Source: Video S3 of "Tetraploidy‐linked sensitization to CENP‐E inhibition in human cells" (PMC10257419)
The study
The authors compare how human cells of different ploidy respond to anti-mitotic compounds. One of these is GSK-923295, an inhibitor of CENP-E, a mitotic kinesin that helps transport chromosomes along spindle microtubules and align them at the metaphase plate.

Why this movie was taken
It belongs to a live-imaging set comparing mitosis in diploid and tetraploid HAP1 cells, with solvent (DMSO) or GSK-923295. This one shows diploid HAP1 cells stably expressing histone H2B-EGFP, which labels chromosomes and nuclei, treated with GSK-923295 (50 nM in the text). In these experiments diploid cells were co-cultured with tetraploid cells carrying H2B-mCherry. Single panel, greyscale, maximum projection of fluorescence, 20x objective, 37 °C. 71 frames; played at 1500x real time. No clock is printed and the frame interval is not given. Scale bar 10 µm. The spindle and cell outline are not labelled.

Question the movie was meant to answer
How do the chromosomes of a diploid cell behave through mitosis in the presence of the CENP-E inhibitor, and how does that mitosis end?

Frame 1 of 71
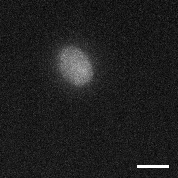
This diploid HAP1 cell is still in interphase, or at the latest very early prophase. H2B-EGFP, built into its nucleosomes, fills a smooth oval nucleus about 13 by 10 µm, with slightly uneven chromatin but no separate condensed chromosomes. The even outline suggests that the nuclear envelope is intact, although no marker reports it. Since the movie was made to follow mitosis, the cell is probably in G2, but this frame cannot establish that.

Normally, chromosomes condense, the envelope breaks down, and spindle microtubules capture the kinetochores. Many chromosomes attach near the equator without much help. Those that start close to a pole are first drawn poleward by dynein, and CENP-E, a plus-end-directed kinesin at kinetochores, then carries them along microtubules to the metaphase plate. Unattached kinetochores keep the spindle assembly checkpoint active, which restrains APC/C and delays anaphase.

GSK-923295 locks CENP-E onto microtubules in a non-motile state, so work in other cells predicts a plate with some chromosomes stranded at the poles. The movie tests whether a diploid cell at 50 nM can still align them, how long it waits, and whether it divides cleanly, missegregates, slips out of mitosis or dies. CENP-E acts only after envelope breakdown, so an ordinary-looking nucleus here says nothing yet about the drug's effect.

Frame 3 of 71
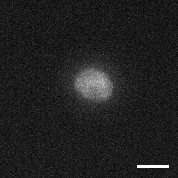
The cell is still in interphase or, at most, very early prophase: its H2B-EGFP chromatin remains spread through one smooth-edged nucleus, with no separate condensed chromosomes. The faint patchiness is about as strong as the image noise, so it is not evidence of condensation.

The nucleus has become slightly less elongated, about 12 by 10 µm, and its long axis has turned. It also sits about 8 µm from its starting position, almost all of this displacement coming in the last step. Nuclei turn and shift when cytoskeletal forces act on them through the envelope, or when the whole cell crawls. Cells nearing mitosis also loosen their adhesions and round up, which could let the nucleus become rounder. With no cell outline or neighbour for reference, these cannot be told apart, and a stage shift could also explain the jump.

Chromosome alignment has not begun, so CENP-E inhibition is still untested here.

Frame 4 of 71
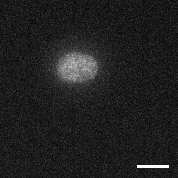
The cell has not visibly entered mitosis: its H2B-EGFP chromatin still fills one smooth-edged nucleus, suggesting that the envelope still confines it. The chromatin is more granular than before, its fine contrast about 40% above that at frame 1 and rising through frame 3, while image noise has grown far less. This could be the first compaction by condensins in prophase, but a sharper focus would also produce it, so condensation stays a possibility until separate threads appear.

The nucleus has lengthened again to about 13 by 10 µm, close to its starting proportions. The rounder shape at frame 3 was therefore transient, which weakens the earlier suggestion that mitotic rounding had begun. Changing cytoskeletal tension or a tilt of the nucleus could explain it.

The nucleus has also moved about 7.5 µm in this single step and returned to within 1 µm of where it lay at frame 1. A crawling cell would rarely retrace its path so exactly, so the jump at frame 3 was most likely a one-frame stage or field shift, not migration. Chromosome alignment, where CENP-E acts, has still not begun.

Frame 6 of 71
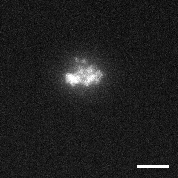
The cell has entered mitosis and reached prometaphase, with most chromosomes already gathering toward the spindle equator. At frame 5 the smooth nuclear outline gave way to a brighter, lumpy horseshoe of chromatin, so the chromosomes had condensed and the envelope had probably broken down. The central gap may be where the forming spindle excluded or pushed aside chromosomes. By frame 6 they form a ragged band about 12 by 6 µm, probably an immature plate seen roughly edge-on. H2B-EGFP brightens because the same histones now occupy less volume.

Two small chromatin bodies lie about 5 µm to one side of the band, probably one or a few chromosomes near a spindle pole. CENP-E inhibition would strand such chromosomes, but untreated prometaphase cells also have them briefly; persistence will be the test. Gathering of the majority fits CENP-E-independent capture near the equator, or residual CENP-E activity at 50 nM.

Such rapid entry makes frame 4's granularity more likely to have been early condensation.

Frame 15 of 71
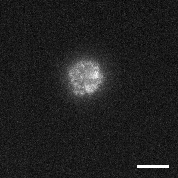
The cell remains in mitosis with most chromosomes in a metaphase plate but a few stranded near both poles, and anaphase has not begun. The round, textured chromatin now visible is most likely the plate seen face-on, not a re-formed nucleus. The view has flipped repeatedly: an edge-on band at frame 7, a disc at 8 and 9, edge-on at 10, a disc at 11, tilted at 12, compact bars about 12 by 3 µm at 13 and 14, and now a disc again. One disc-shaped plate explains all these views, whereas repeated decondensation and recondensation would not. Its spread in the plane of view also explains the dimmer H2B-EGFP.

The spindle is therefore reorienting within single intervals; even between two edge-on views, frames 13 and 14, the bar lies about 90° apart. Cortical dynein pulling on astral microtubules may turn the spindle, or the whole rounded cell may roll.

Small chromatin bodies lay about 5-6 µm from the plate on both sides in frames 7, 10, 13 and 14. Their recurrence since frame 6 supports failed CENP-E-dependent congression, although individual chromosomes cannot be tracked and those at the poles are hidden in this view. Their unattached kinetochores probably keep the checkpoint active.

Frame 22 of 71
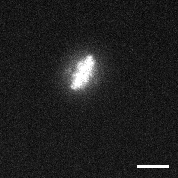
The cell is still held in metaphase, and its spindle keeps swinging without separating the chromosomes. The plate lay face-on or slightly tilted at frames 16 and 17, turned nearly edge-on at 18, was face-on again at 19 and 20 as a disc about 12 µm across, then edge-on at 21; by frame 22 the bar had turned about another 25°. Its length, about 12 µm, matches the disc's diameter, which supports one plate changing orientation rather than chromatin decondensing and recondensing. Each swing takes no more than one frame interval, probably through uneven dynein pulling on astral microtubules or rolling of the rounded cell.

At least one chromosome remains stranded: at frame 18 a discrete H2B-EGFP body lies about 6 µm off the plate. Much fainter signal lies to one side of the plate in frame 21 and to the other in frame 22. With the several bodies of frames 7-14 reduced to one clear body, some stranded chromosomes have probably congressed late, though defocus could hide others. Even one unattached kinetochore can sustain the checkpoint (PMC4673239), which would explain why a largely complete plate still waits.

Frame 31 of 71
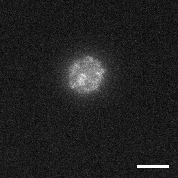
The cell is still arrested in metaphase, and its spindle keeps tumbling without anaphase. The plate was near face-on at frame 23, close to edge-on through 24-26, tilted at 27, face-on at 28, edge-on at 29 and 30, and is face-on again now. The disc's diameter and the bar's length both stay near 12 µm, so the chromosomes remain in one cohesive plate while the axis reorients, sometimes within one frame.

At least one chromosome remains stranded, probably near a pole: a discrete H2B-EGFP body lies about 5 µm off the plate in both frames 29 and 30, and a fainter one at similar distance in frame 25. The frame 29 body carries only about 1% of the chromatin signal, roughly what a single chromosome would. Congression was therefore not finished by frame 22, which fits CENP-E inhibition sustaining the checkpoint. The bright clump over the present disc could be polar chromatin in projection, or just plate texture.

In other human cells, Plk1 at spindle poles lowers cortical LGN, NuMA and dynein, which anchor the spindle (PMC6240335), and misaligned chromosomes have been seen together with spindle rotation (PMC6320846). Unbalanced pulling caused by Plk1 on polar chromosomes is a possible cause here, though whole-cell rolling remains possible.

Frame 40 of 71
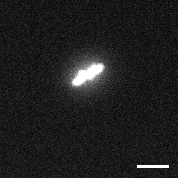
The cell is still held in metaphase, but its stranded chromosome has gone from view and the tumbling has eased. At frame 34 the edge-on plate was tight and straight, with one small H2B-EGFP body about 5 µm off it, probably a single chromosome near a pole. A chromosome there, unable to congress without working CENP-E, could by itself have kept the checkpoint signalling. The plate was tilted or face-on at frames 35-37, which would hide such a body.

At frames 38, 39 and 40 the plate lies edge-on, about 12 by 3-4 µm, and no separate body is visible in any of them. The polar chromosome has therefore probably reached the plate, by CENP-E-independent capture or residual motor activity, although it could be out of focus. The plate's flanks are uneven at frame 40, with a bump on either side. Early anaphase should widen the plate along its whole length, so the bumps more likely reflect imperfect alignment or a twisted plate.

The spindle axis has now stayed in the plane of view for three frames running, turning only within it. At frame 35 the tilted plate showed chromatin denser around its rim, consistent with chromosomes ringed around the spindle axis.

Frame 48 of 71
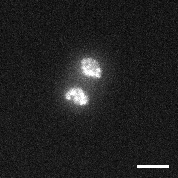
The cell has finally entered anaphase and pulled its chromosomes into two separate sets, ending an arrest of about 42-44 frame intervals by division rather than slippage. The plate stayed edge-on in every frame from 41 to 47, as it had since 38, swinging only within the plane of view, and no polar chromosome appeared in any of them. Late congression, by CENP-E-independent capture or residual motor activity, therefore looks likely, several intervals before anaphase. The flanks were still uneven at frame 41 and straighter from 42. The last kinetochores probably then attached stably and silenced the checkpoint, letting APC/C-Cdc20 trigger securin and cyclin B destruction and separase cut cohesin.

At frame 47 the plate was still single; one interval later the two sets lie about 9.5 µm apart, so the whole separation fell between frames. The notch in one set faces away from its sister, as when chromosomes curve around a pole. Grainier, less intense H2B-EGFP could mean early decondensation or a tilted view.

No bridge or lagging chromosome is visible between the sets, but single-chromosome missegregation cannot be excluded, and cytokinesis is not reported by this marker.

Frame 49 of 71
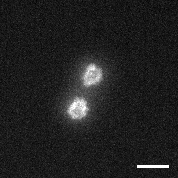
The two sister chromosome sets are probably passing from late anaphase into telophase, now about 11 µm apart against 9.5 µm one interval ago. Most of the visible separation therefore came in the previous step, but the distance in depth is hidden. A DMSO-treated diploid cell of the same study moved its sets from about 9 to 17 µm apart over the same step, so the small gain here is either weak anaphase B elongation or a spindle that has tilted out of the plane.

Tilt is supported by the sets themselves. Each has become a rounded mass about 7-8 by 6.5 µm, with H2B-EGFP weaker in the middle than around the rim. Chromosomes clustered around a pole form such a cup or ring when seen from the pole, and the notch seen at frame 48 may be the same hollow from another angle. Tilt would also dim the chromatin, so decondensation and envelope reassembly remain only probable.

The sets have nearly equal areas and H2B-EGFP signals equal to within about 10%, with no bridge, laggard or separate micronucleus visible. This favours a largely balanced division, but could not reveal one misplaced chromosome.

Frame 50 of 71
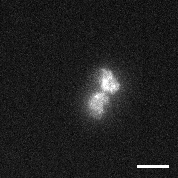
The two chromosome sets are probably in telophase and re-forming daughter nuclei, and they now lie closer together. Their centres are about 7.5 µm apart, against 11 µm one interval ago, with their facing edges nearly touching. Chromosomes are not being rejoined: a narrow dimmer gap still separates two distinct masses. Daughter nuclei in other cells often drift back toward the midbody as the spindle disassembles and the cells respread, but the pair may simply have tilted further in depth, which a projection would shorten; the ring-shaped sets at frame 49 make tilt the likelier reading.

Each mass has changed from a compact ring to an irregular, elongated shape roughly 8 by 6 µm, with softer H2B-EGFP edges. This could be early decondensation, though tilt or defocus would look similar. The pair also moved together by about 6 µm, through cell or stage movement. Without a membrane marker, completed cytokinesis and furrow regression cannot yet be distinguished.

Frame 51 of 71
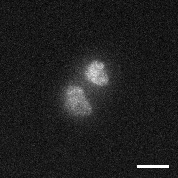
The daughter nuclei are now clearly re-forming as two separate bodies, with chromatin decondensing from the compact mitotic state. Each mass has expanded, to roughly 8.5 by 6.5 µm in one and 11 by 7 µm in the other, while H2B-EGFP has dimmed and smoothed, as expected when the same histones spread through more volume. The rounder edges suggest envelope reassembly, although no marker reports it.

The centres are again about 10 µm apart with a dark gap between them, so the approach at frame 50 was transient. Tilt or brief movement now explains it better than steady drift toward the midbody, and regression of the furrow gains no support.

The larger nucleus is also the dimmer one, so it may simply be flatter or further decondensed rather than carrying more DNA. The notched curl in its sister is continuous with the main mass, probably a lobe of the re-forming nucleus. No separate micronucleus or bridge is visible.

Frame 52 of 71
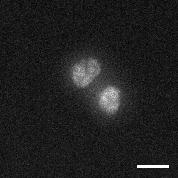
The daughter nuclei keep re-forming as two separate bodies about 11 µm apart, and the pair has swung roughly 80-100° in one interval. The daughters are probably moving around each other as they respread, or the pair is rolling while still joined by a midbody, but without membrane or tubulin labels these cannot be told apart. If brightness identifies them, the brighter nucleus measures about 9 by 7 µm and the dimmer about 9.5 by 8 µm. Their more similar apparent sizes support the view that frame 51's difference came largely from flattening or tilt, not unequal DNA.

The dimmer nucleus now has a deep cleft opening roughly away from its sister, with its two lobes joined at the base. The envelope has probably sealed around chromosomes still curved about the old spindle pole, so the cleft may preserve that hollow. A shape inherited from CENP-E inhibition is possible but not shown. There is still no detached micronucleus or chromatin bridge.

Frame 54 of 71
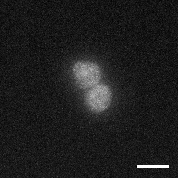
The daughter nuclei are settling into interphase form: both are now smooth, rounded bodies, about 9 by 8 µm each. Their H2B-EGFP is dimmer and more even, consistent with continued decondensation and nuclear import swelling them, though flattening as the daughters respread, or softer focus, would look similar. Their total signals are equal to within about 5%, which supports a balanced division but cannot exclude one misplaced chromosome.

The cleft had already gone by frame 53, so it was either a fold visible from only one angle or a hollow that filled as the nucleus expanded; my suggestion of an inherited shape loses support. The brighter nucleus also changed places at frame 53, so brightness is a poor identifier. The pair's axis still turned by at least about 75° at frame 52 whichever nucleus is which, so only the direction of that swing is uncertain.

The centres moved from about 11 to 12.5 µm apart, then to 8 µm, leaving the nuclei touching or overlapping in projection. Close-packed daughters or tilt could explain this, as could furrow regression leaving one binucleate cell. Two distinct outlines argue against nuclear fusion, and no micronucleus is visible.

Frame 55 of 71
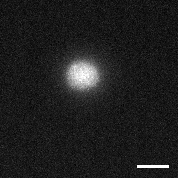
The two daughter nuclei have most likely come to lie one above the other, so they project as a single body rather than having merged. Their H2B-EGFP now forms one mass about 10.5 by 9.5 µm, near where one daughter lay. It is much brighter than either nucleus at frame 54 and covers about a third less area than the two combined. Loss of one nucleus would not brighten the other, whereas overlapping nuclei with blurred fluorescence adding through depth would.

The daughters are probably still rounded and loosely held, perhaps by a midbody, so the pair can roll upright or one can climb over the other. This weakens my frame 54 suggestion that they were flattening as they respread.

Nuclear fusion in one interval is unlikely, and the even signal gives no sign of recondensing chromosomes or apoptotic fragments. Furrow regression bringing two nuclei together in one cell remains possible; their reappearance as separate bodies would rule out fusion, but not binucleation.

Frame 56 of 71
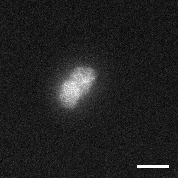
The daughter nuclei are sliding back out from behind one another, which supports the overlap reading of frame 55 and argues strongly against fusion. Their H2B-EGFP now forms a stepped, elongated body about 14 by 8 µm, with a brighter lobe and a dimmer lobe whose centres lie roughly 6 µm apart. The peak signal has fallen as the pair spreads out, as expected when less chromatin is stacked through depth.

The nuclei are therefore probably still in rounded, closely apposed daughters that roll or climb over each other, perhaps tethered by a midbody. The brighter lobe may be the region of remaining overlap or a more compact nucleus, so brightness still says nothing reliable about DNA content.

Two nuclei moving this freely within one binucleate cell would look similar, so cytokinesis remains unproven. The chromatin stays smooth, with no fragmentation or separate micronucleus, so neither death nor a gross segregation error is evident.

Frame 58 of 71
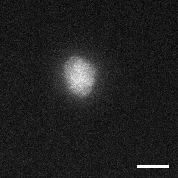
The daughter nuclei have swung back over one another and stay largely overlapped, so the separation at frame 56 was brief. At frame 57 their H2B-EGFP closed into one oval about 12.5 by 8.5 µm, and by frame 58 it widened to about 12.5 by 10 µm. A bright central zone flanked by dimmer shoulders fits two partly offset nuclei whose fluorescence adds where they overlap.

Repeated stacking and unstacking suggests that the daughters are still rounded and pressed together, rolling as a pair, instead of respreading side by side. A persistent midbody could hold them, but two nuclei in one binucleate cell would also stay close, and this marker cannot decide between them.

The oval happens to be about the size of the mother's nucleus at frame 1, so this view alone could pass for one nucleus; the two lobes at frame 56 argue against that. The chromatin remains smooth, with no recondensation or fragmentation, although a small micronucleus could be hidden in the overlap.

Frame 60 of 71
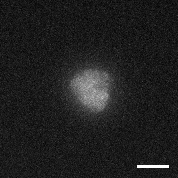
The daughter nuclei have come out from behind one another again and now sit nearly side by side, which further supports stacking over fusion. At frame 59 they were still mostly overlapped in a bright body about 12 by 10.5 µm, with a small bump at one edge. One interval later the H2B-EGFP is clearly dimmer and covers about 13 by 13.5 µm, with a notch between two lobes whose centres lie about 7 µm apart. The projected area is roughly that of both nuclei at frame 54 combined, as expected if little chromatin remains stacked.

The bump was probably the edge of the second nucleus emerging, although a nuclear lobe or a small micronucleus pressed against it would look similar. The daughters may be starting to respread and flatten, but earlier separations reversed, so this needs to persist. The lobes look continuous away from the notch, so contact, slight overlap and a shared cytoplasm all remain possible.

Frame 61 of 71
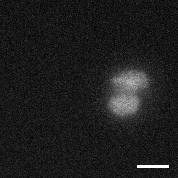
The daughter nuclei have come apart again into two distinct bodies, so they had been stacked rather than fused. Their H2B-EGFP now forms two smooth ovals, about 11 by 7 µm and 10 by 7.5 µm, with centres about 7 µm apart and a dimmer zone where frame 60 had only a notch on one side. The weak signal in that zone is broad, more like blur from two close nuclei than a thread-like chromatin bridge, although a thin bridge could be lost in it.

The longer nucleus tapers at one end, possibly from tilt or from something pressing on it; the difference in outline does not show unequal DNA, and the two total signals are in fact equal to within a few per cent.

The pair has also shifted about 11 µm in one interval. Both nuclei moved together, as joined daughters or a binucleate cell would, but a stage shift would carry them along equally. Cytokinesis therefore stays unproven, and no separate micronucleus or fragmentation is visible.

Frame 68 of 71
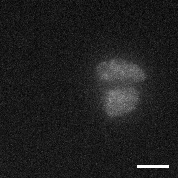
The daughters have probably respread and flattened into interphase. Their nuclei have stayed side by side through these intervals, with none of the stacking that reversed every earlier separation, so frame 60's tentative respreading now has support. Their centres have eased from about 7 to 8.5-9 µm apart, and each nucleus has grown gradually from about 60 to 90-100 µm² in outline, to about 15.5 by 8 µm in one and 11.5 by 10 µm in the other. H2B-EGFP dims as they enlarge, yet its total falls by only about 4%, so the same histones are spread over a wider, thinner nucleus and bleaching contributes little. G1 swelling through nuclear import may add to the growth.

The nuclei now face each other across a clear gap with nearly parallel edges. Two daughter cells pressed along a shared border would produce this, which modestly favours completed cytokinesis, although a binucleate cell remains possible. No bridge, micronucleus or fragmentation is visible, so the delayed mitosis appears to have ended in two intact nuclei, with single-chromosome errors still undetectable.

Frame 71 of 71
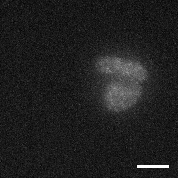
The daughters remain in interphase with two intact nuclei, side by side for about ten frames, so the respreading inferred at frame 68 has held. The longer nucleus is now about 16.5 by 7 µm and bends slightly around its sister, about 12 by 10 µm, probably because the nuclei or their cells press on each other. Their areas have stopped growing, their centres are about 8 µm apart and the gap has narrowed at one end. The parallel edges I took as modest support for completed cytokinesis did not persist, so that question stays open.

H2B-EGFP shows no bridge, micronucleus, fragmentation or recondensation, and the two nuclei still carry nearly equal total signal. This diploid cell therefore met CENP-E inhibition with a few stranded chromosomes, waited about 42-44 intervals, its plate tumbling until about frame 37 and then staying edge-on with no polar chromosome visible, and entered anaphase with two chromosome sets. That fits a checkpoint delay that was eventually satisfied, rather than slippage or death in mitosis. Missegregation of a single chromosome, and the daughters' later fate, remain unknown.

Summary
Chromosomes align when spindle microtubules capture their kinetochores, and CENP-E carries those near the poles to the plate; unattached kinetochores hold off anaphase through the spindle checkpoint. The H2B-EGFP nucleus was smooth at frames 1-4. Chromosomes had condensed by frame 5, and by frame 6 most formed a band, leaving a few bodies about 5 µm away, probably near a pole. The cell then stayed in mitosis until frame 47. Until frame 37 its plate flipped repeatedly between edge-on (frames 10, 13, 18, 22, 29, 34) and face-on views; from 38 to 47 it stayed edge-on. Off-plate bodies lay on both sides of the plate at frames 7-14, usually one was seen at 18-34, and none from 38. Chromosomes separated between frames 47 and 48, 42-44 intervals after mitotic entry. Two nuclei re-formed (frames 50-54), overlapped and separated repeatedly (frames 55-61), then stayed side by side and enlarged through frame 69 before levelling off. The interval is not given, so the delay cannot be stated in minutes; if playback were 5 frames per second, it would be about 3.5 hours.

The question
The movie answers this partly. Most of this diploid cell's chromosomes aligned early despite the CENP-E inhibitor, while a few stayed off the plate (frames 6-14, 18, 29, 30, 34). The plate looked free of polar chromosomes from frame 38 and split into two sets at frame 48. Two nuclei with nearly equal H2B-EGFP and no visible bridge or micronucleus followed (frames 51-71), so mitosis ended in anaphase, not slippage or death. In the study's DMSO movie, a diploid cell divided about 4-5 intervals after its chromosomes condensed, with no off-plate body on a settled plate, so the delay here is roughly tenfold if the intervals match. In its inhibitor-treated tetraploid movie, the cell kept polar chromosomes, stayed in mitosis for about 150 frames and ended in scattered compact chromatin without a clear two-way division. These are single cells, so they fit a drug effect and a ploidy difference but cannot prove either. Checkpoint signalling and late congression are inferred. Cytokinesis is unproven, one missegregated chromosome would be missed, and polar chromosomes may have been hidden when the plate was face-on.

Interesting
1. The plate tumbled, often within one interval, until frame 37, then stayed edge-on for ten frames, just when off-plate chromosomes were no longer seen. Plk1 at spindle poles lowers cortical LGN, NuMA and dynein in other human cells (PMC6240335), so polar chromosomes might disturb spindle anchoring. However, the inhibitor-treated tetraploid cell held its plate edge-on for over 25 frames with polar chromosomes still present, so they are not sufficient, and the rounded cell may simply roll. I am confident of the reorientation and its end, not its cause. Labelled tubulin, membrane and LGN, compared with DMSO cells arrested by proteasome inhibition, would separate these.

2. The last off-plate chromosome was gone from view by frame 38, yet anaphase came only at frame 48. Checkpoint silencing may be slow, or a hidden or poorly attached kinetochore may have remained. The plate also held together, without the cohesion fatigue reported in inhibitor-arrested HeLa cells (PMC4673239). I have moderate confidence in the gap and low confidence in its cause. Live Mad2 or Mad1, a cyclin B reporter and faster three-dimensional imaging would test this, and centromere counts would test segregation fidelity.

3. The daughter nuclei never lay more than about 12.5 µm apart, and they stacked and unstacked before settling, whereas the DMSO diploid cell's nuclei reached about 20 µm apart and never overlapped. A tilted division, slow respreading, a persistent midbody or a binucleate cell could each explain this. I am fairly sure that they overlapped without fusing, because total H2B-EGFP stayed constant while they merged and parted. Membrane and midbody labels would distinguish the causes, more DMSO cells would show how unusual this is, and p21 or cell-cycle reporters would show whether long mitosis affects the daughters.

